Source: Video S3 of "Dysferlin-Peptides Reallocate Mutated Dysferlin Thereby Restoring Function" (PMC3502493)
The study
Dysferlin is a muscle membrane protein involved in calcium-dependent repair of small membrane wounds; its mutations cause limb girdle muscular dystrophy 2B. The authors treat cells carrying missense mutations with short dysferlin-derived peptides joined to the cell-penetrating peptide TAT, and test what these do to mutant dysferlin and to membrane repair.

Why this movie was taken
It is one of four laser-wounding movies (untreated mutant, nonsense peptide, specific peptide, normal cells). Here a cultured primary human myotube from a patient with DYSF p.G299R was treated with peptide A2, a 10-mer carrying the same mutation. Green is FM1-43, a fluorescent dye in the medium, used to follow dye entry after wounding. A 2.5×2.5 µm area at the edge of the plasma membrane was irradiated with an argon laser for 37 s in calcium-containing solution. Confocal, single panel; the methods state 24 images, one every 20 s, after injury. No clock or scale bar is visible in the frames supplied.

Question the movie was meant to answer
After laser wounding of a peptide-treated mutant myotube, how does FM1-43 fluorescence change over time, and where?

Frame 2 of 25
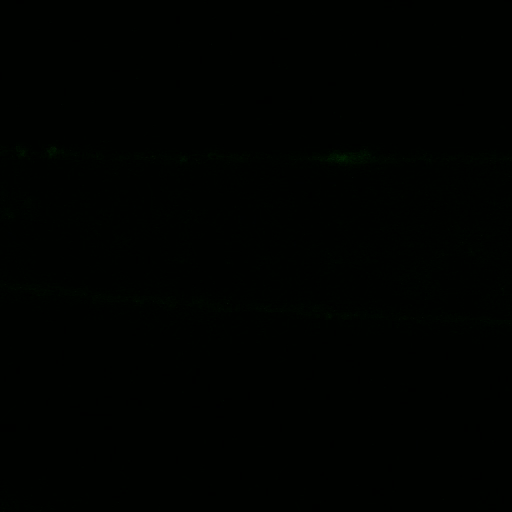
The system is a multinucleated muscle cell whose plasma membrane must reseal quickly when torn. In healthy muscle, calcium entering through a wound is thought to make dysferlin, a membrane protein with calcium- and lipid-binding C2 domains, help vesicles fuse with each other and with the surface, patching the hole within tens of seconds to minutes. This patient's dysferlin carries p.G299R. In a survey of 113 missense variants, 64 reached the cell surface poorly, and one well-studied mutant, L1341P, misfolds and is degraded by the proteasome (PMC8741482), so too little working dysferlin may sit at this membrane. The movie asks how a myotube given peptide A2 handles a laser wound. FM1-43 fluoresces weakly in water and strongly in lipid, so it faintly stains the outer leaflet, and once inside a breach it lights up internal membranes. Continued spread would mean an open wound; a plateau would suggest resealing.

At present the myotube is largely dye-free inside: its two long edges are barely traced and the cytoplasm between them is dark. One edge has gained a brighter, elongated patch that hugs the membrane and was not there in the frame before. It is therefore probably the fresh laser wound with dye just beginning to bind, not a fold that was already present. Fainter spots farther along the same edge predate it and are probably folds or vesicles. The time course must show whether the wound is open or sealing.

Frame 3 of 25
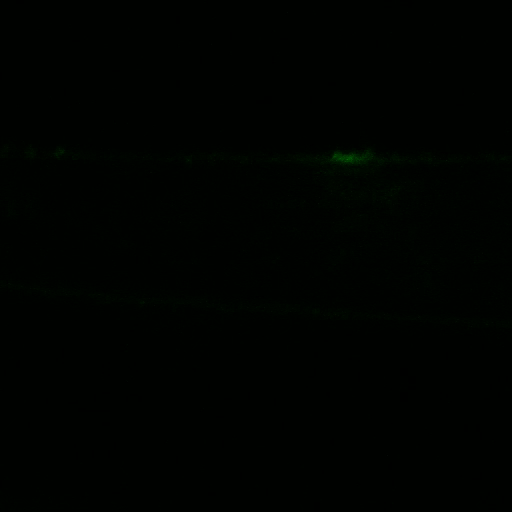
The myotube's membrane is now letting dye in: FM1-43 has increased sharply at the patch on one edge, and for the first time a faint, uneven haze lies in the cytoplasm directly beneath it. This supports the earlier guess that the patch is the laser wound, since surface folds alone would not produce a new signal deeper inside.

The brightest dye stays within about the same length of edge and bulges slightly outward. Dye entering the breach is probably being captured by the first membranes it meets, such as torn surface membrane, sarcoplasmic reticulum and vesicles, so little travels farther. The bulge could be vesicles gathering and fusing as a patch, or simply disrupted membrane; dye alone cannot separate these. The haze is patchy and fades with depth, as expected if it binds scattered organelles. The opposite edge remains only faintly stained. Entry has occurred within this interval, but whether the wound is still open depends on whether the signal keeps climbing.

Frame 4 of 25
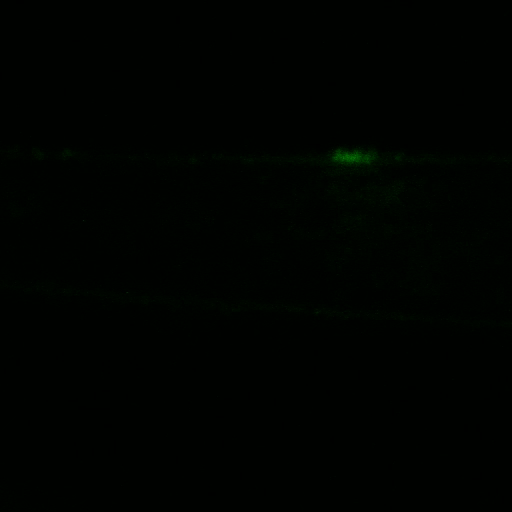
The myotube is still taking in dye through its wound, because FM1-43 has risen both at the patch and in the cytoplasm over this 20 s. The patch brightens and fills in its previously uneven outline while lengthening only slightly along the edge. More lipid is being stained at the same spot, either because dye reaches internal membranes through an unsealed gap or because vesicles deliver membrane whose exposed surface then takes up dye. The second could continue after sealing, so a rising patch alone does not prove an open hole.

The patchy haze says more about the interior: it grows by about half just beneath the wound and by more than that deeper, with faint patches now past the middle of the cell. It remains far weaker than the patch, so most of the captured dye stays near the surface, but some is travelling inward. Spots on the wounded edge, on one flank, slide toward the wound while the wound itself hardly moves, perhaps because the cell shortens locally after calcium entry. A small spot now stands out on the membrane just beside the wound; it may be a vesicle or a fold, and one frame cannot show whether it is part of the repair response.

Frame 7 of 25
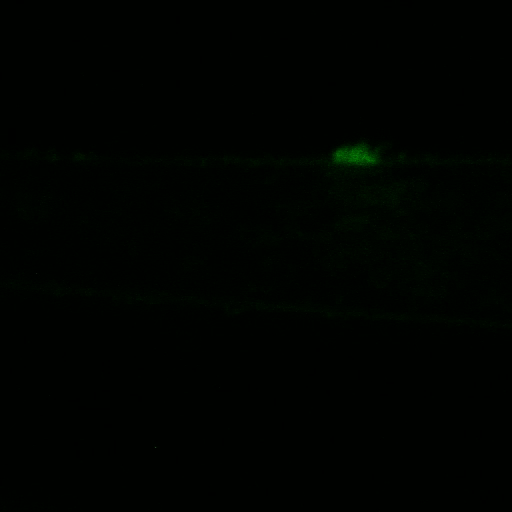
The wounded myotube is adding stained membrane on the outer side of its injury while dye continues to work its way inward. Over about 60 s the FM1-43 patch has thickened outward past the line of the cell edge and brightened modestly, while its length along the edge has barely changed. The outer border has become ragged, with a faint wisp at one end by the current frame. Membrane is probably piling up and protruding at the wound: vesicles may be fusing there, or damaged membrane may be blebbing out for shedding. In laser-injured mouse muscle fibres, annexin A6 repair caps give off membranous blebs (PMC9431694), and in cancer cells ESCRT-III is part of the repair response (PMC6491720), but simple spillage of torn membrane would look similar.

The haze rises by about a third beneath the wound and by about three-quarters in the far half of the cell, where faint patches now approach the opposite edge. Dye is therefore still entering, or moving on from membranes it reached first; the breach may be narrowing but it cannot be called closed. The haze stays more than ten times weaker than the patch, which captures most of the dye. The small neighbouring spot persists without joining the patch, giving no sign that it feeds the repair.

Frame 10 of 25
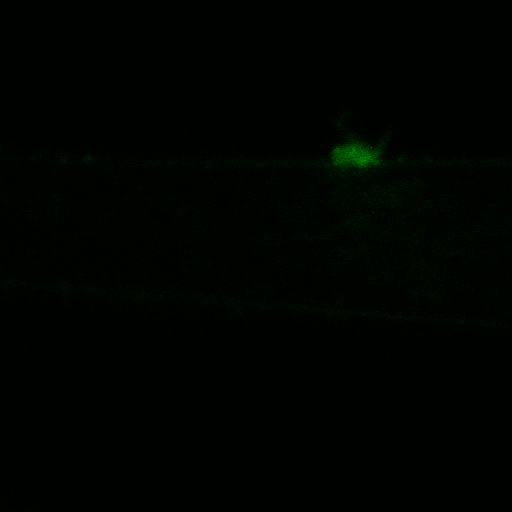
The myotube is now extruding membrane from its wound into the medium as two thin, FM1-43-stained strands. The wisp at one end of the patch lengthens early and then mostly thickens. A second strand rises from the middle, keeps growing over about 40 s and ends up bent, so it is probably flexible and free at its tip. Because FM1-43 shines in lipid, the strands probably contain membrane, not just escaping cytosol. This favours outward release over vesicles simply collecting under the surface, and the shape suits tubes or shreds better than round blebs. The cell could be shedding damaged membrane, or internal membrane could be spilling through a gap that is still open; dye cannot separate these.

The patch itself keeps its length and brightens little. The haze across the cytoplasm still climbs, but only by about a tenth over this minute, clearly slower than in the minute before. That slowing fits a breach that is closing, though internal membranes near the wound filling with dye would give the same curve, and material is still emerging.

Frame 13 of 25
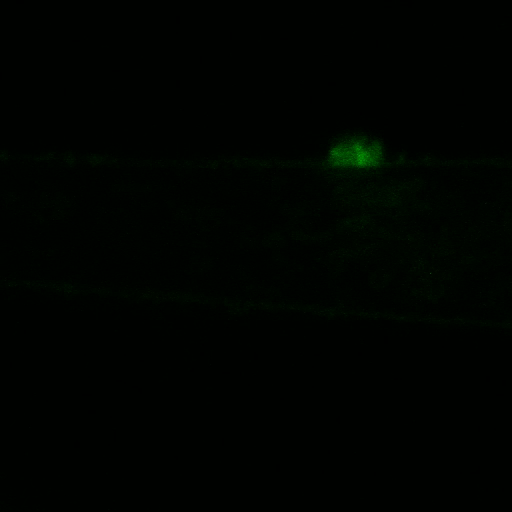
The wounded myotube no longer shows its strands and now carries a thicker, domed mass of stained membrane outside the wound. The end strand is lost first, within about 20 s, as that end of the mass grows taller, so it probably folded or retracted into it. The middle strand swings down toward the cell surface over about 40 s, supporting the idea that it is flexible with a free tip, and then disappears. It may have collapsed, detached or left the optical section; no released fragment is visible, so shedding remains unproven.

The mass grows mainly outward and only slightly along the edge, with similar overall FM1-43 brightness but a brighter band inside, perhaps where membrane is packed or folded. Its added volume probably reflects continued extrusion or swelling, plus any collapsed strands. Its inner border stays at the cell edge. The cytoplasmic haze gains another tenth to a fifth at all depths, with its patches extending through the cell to the opposite side, so dye is still creeping in or redistributing among internal membranes. The slow pace favours a restricted breach, but this is not yet a plateau.

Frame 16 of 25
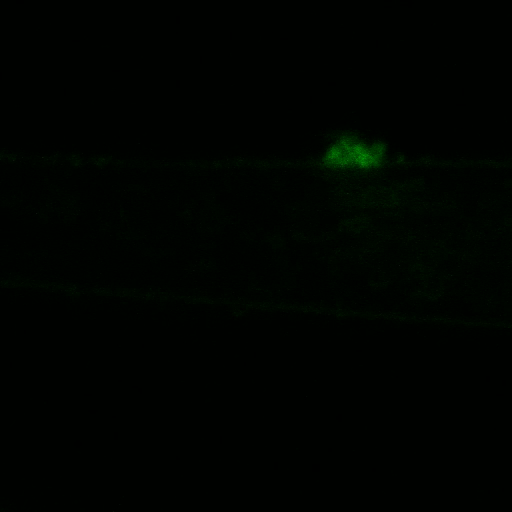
The myotube has slowed its build-up of membrane at the wound and is mostly reshaping what is already outside. Over about 60 s the smooth dome becomes lobed: the shallow notch in its outer border deepens between a broad, taller lobe and a smaller one that flares away from it, and a faint wisp begins to lean out from the taller lobe. The mass widens slightly along the edge, but FM1-43 brightness and outward reach change little. The bright band tilts as the lobes spread, which suggests folded membrane opening or shifting rather than much new lipid arriving. The lobes could be swelling blebs or loose folds, and no fragment is seen leaving, so shedding is still unproven.

The patchy haze, which already reaches across the cell, now rises by less than a tenth in a minute, and the small neighbouring spot remains separate. This first near-plateau inside the cell strengthens the case for a closed or very restricted breach. It is not proof, because internal membranes may simply be close to equilibrium with whatever dye still leaks in; the same saturation could explain the steady brightness of the external mass.

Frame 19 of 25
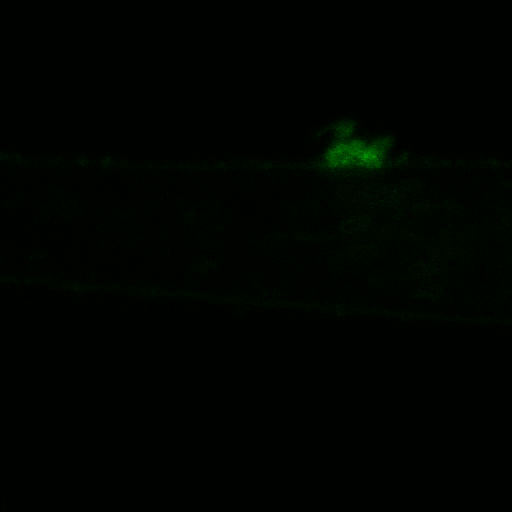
The myotube's external membrane mass is stretching outward again, so the slowdown in the last note was only a pause. Over about 60 s the top of the taller lobe rises steadily and narrows at its base into a knob on a dimmer neck, with a thin wisp trailing from its side, while the smaller lobe draws out into a slanted finger. The neck suggests loosely held membrane being pulled or pushed away, perhaps toward release, but the knob is still attached. A stained particle drifting through the medium comes from outside the field, so it is no evidence of shedding here.

The small neighbouring spot also lengthens outward, which favours a surface fold or protrusion over an internal vesicle. In one step between the first and second 20 s the opposite edge jumps inward by about 3% of the cell's width, the external mass gains total FM1-43 and the haze just beneath the wound drops by about 15%. That combination suggests the cell shifted or twitched through the optical section, so the gain may not be newly extruded membrane and the drop is not dye leaving. Deeper haze stays level, which still fits a closed or tightly restricted breach.

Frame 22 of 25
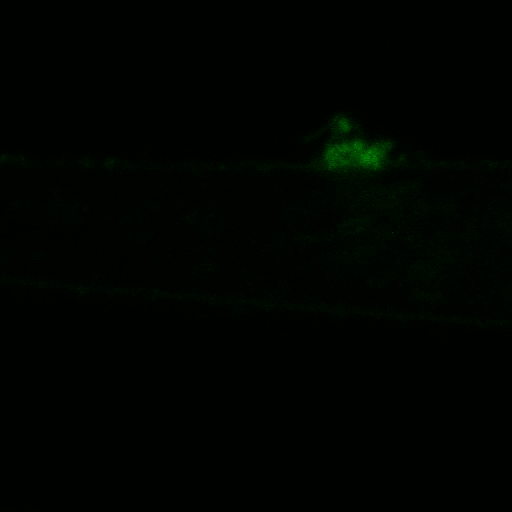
The myotube is drawing a knob of membrane away from the mass above its wound, but keeps it attached. Over about 40 s the knob moves slightly farther out and condenses around a small FM1-43-bright core while its neck thins to a faint veil and its side wisp lengthens. It then holds position for the last 20 s, with the veil still joining it to the mass and a second faint strip rising on its other side. Together these look more like a loose sheet or loop than a bud about to separate. The tightening could be an early step in shedding, or loose membrane simply rolling up.

The main mass keeps its size and similar brightness, so new membrane is adding little. Its broad lobe now has a dimmer centre within a stained rim, perhaps a bleb-like pocket or an opened fold. The neighbouring protrusion shortens back to a spot, as a flexible surface fold could, and faint stained material lifts off the surface beside it. Cytoplasmic haze stays level through this minute, which favours a sealed or tightly restricted breach now, after the earlier inward spread.

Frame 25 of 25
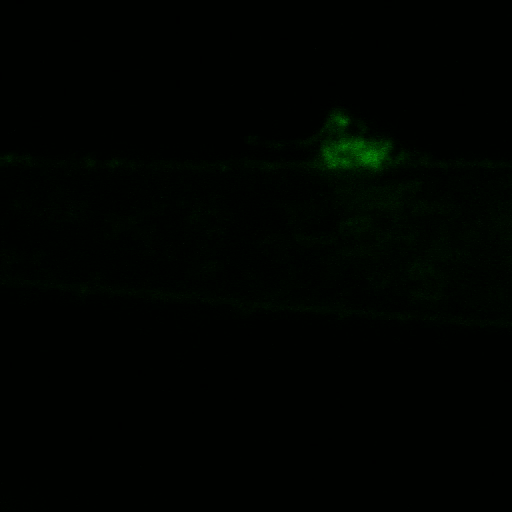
The myotube ends the recording with its wound membrane still attached and still being drawn into tubes, while its interior holds a faint, patchy load of dye that is now rising only slowly. Within the first 20 s the side wisp becomes a long, wavy FM1-43-stained strand, then it sags and straightens over the next 40 s, as a flexible membrane tether would in moving medium. The knob shifts slightly outward, but a stained veil still joins it to the main mass, no release is seen, and faint material also stays raised beside the neighbouring spot.

The mass keeps its size and brightness, including its dim pocket. The haze gains at most about a tenth over this minute, close to the limit of what can be read at such low signal, so a slow leak or uptake by endocytosis remains possible. Dye thus entered fastest early, spread thinly through the cytoplasm, and then accumulated mainly in membrane outside the wound, which favours a sealed or tightly restricted breach without proving one. Whether peptide A2 made this possible, perhaps by sparing mutant dysferlin from degradation, needs the untreated and nonsense-peptide cells for comparison.

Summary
A myotube tears its membrane easily and must close the breach quickly; dysferlin is thought to aid calcium-triggered vesicle fusion there. FM1-43 brightens in lipid, so it reports membrane that the medium can reach. Timed from frame 2 at 20 s per frame, this patient myotube first showed a dim patch on one edge, absent in frame 1. By about 40 s the wound was sharply stained and a weak, patchy haze reached past the middle of the cell; by about 100 s faint patches approached the opposite edge. Cytoplasmic dye had made about half of its total rise by 40 s and nine-tenths by 220 s, then crept up slowly. Meanwhile stained membrane thickened outward, threw out two transient strands and formed a dome (about 40 to 220 s), which split into lobes and raised a knob (220 to 340 s). By about 460 s the knob was still joined by a veil, a long strand trailed away, and no release was seen. Late change was probably mostly rearrangement of membrane already outside.

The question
FM1-43 rose fastest in the first 40 s (frames 2–4), at the wounded edge, and the stained area there then grew mainly outward. Cytoplasmic dye also rose and spread across the cell, but stayed about 5% as bright as the wound and nearly levelled off after frame 13. The companion movies put this in context. Relative to each cell's unwounded edge just after injury, final cytoplasmic dye near the wound is about 1.5 here, 0.3 in the normal myotube, 2.0 in the untreated mutant (after a peak of 2.6) and 4.8 with nonsense peptide. In the last two, dye also stains internal membranes brightly far from the wound, whereas here that region stays faint. This cell therefore lies between normal and untreated mutant, which fits better but incomplete exclusion of dye. There is one cell per condition, with unmatched imaging brightness and possibly unmatched wounds, so this cannot show that peptide A2 caused it. Dye saturation and slow leakage also keep the time of sealing open.

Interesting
1. Damaged membrane goes outward as strands, lobes and a knob. The normal myotube also raises a stained mass, and the untreated mutant grows round, ring-like blebs, so outward growth is not specific to the peptide; the form may differ. This could be attempted shedding or spillage of internal membrane. The growth is clear; its cause is uncertain. Label annexin A6, an ESCRT-III protein and a sarcoplasmic reticulum marker, then block ESCRT.

2. Spots on one flank of the myotube move toward the wound while the wound stays nearly in place. They move fastest in the first 40 s and the distant ones travel farther. Spots on the opposite edge follow, so the whole thickness of the cell is involved, and that flank narrows by about a tenth. Local shortening, perhaps calcium-driven contraction, fits the movement; the narrowing is not what contraction at constant volume predicts, so pulling toward the wound, water loss or a focal shift may contribute. I am sure of the movement, not its cause. Image calcium and surface-bound beads in three dimensions, with and without a myosin inhibitor.

3. Faint deep patches spread early and persist. They could be organelles stained before sealing, slow leakage or endocytosed dye. The rise is clear when averaged over areas, but its source is not. Add a second impermeant dye several minutes after wounding: entry would show an open breach. Repeat with endocytosis blocked.

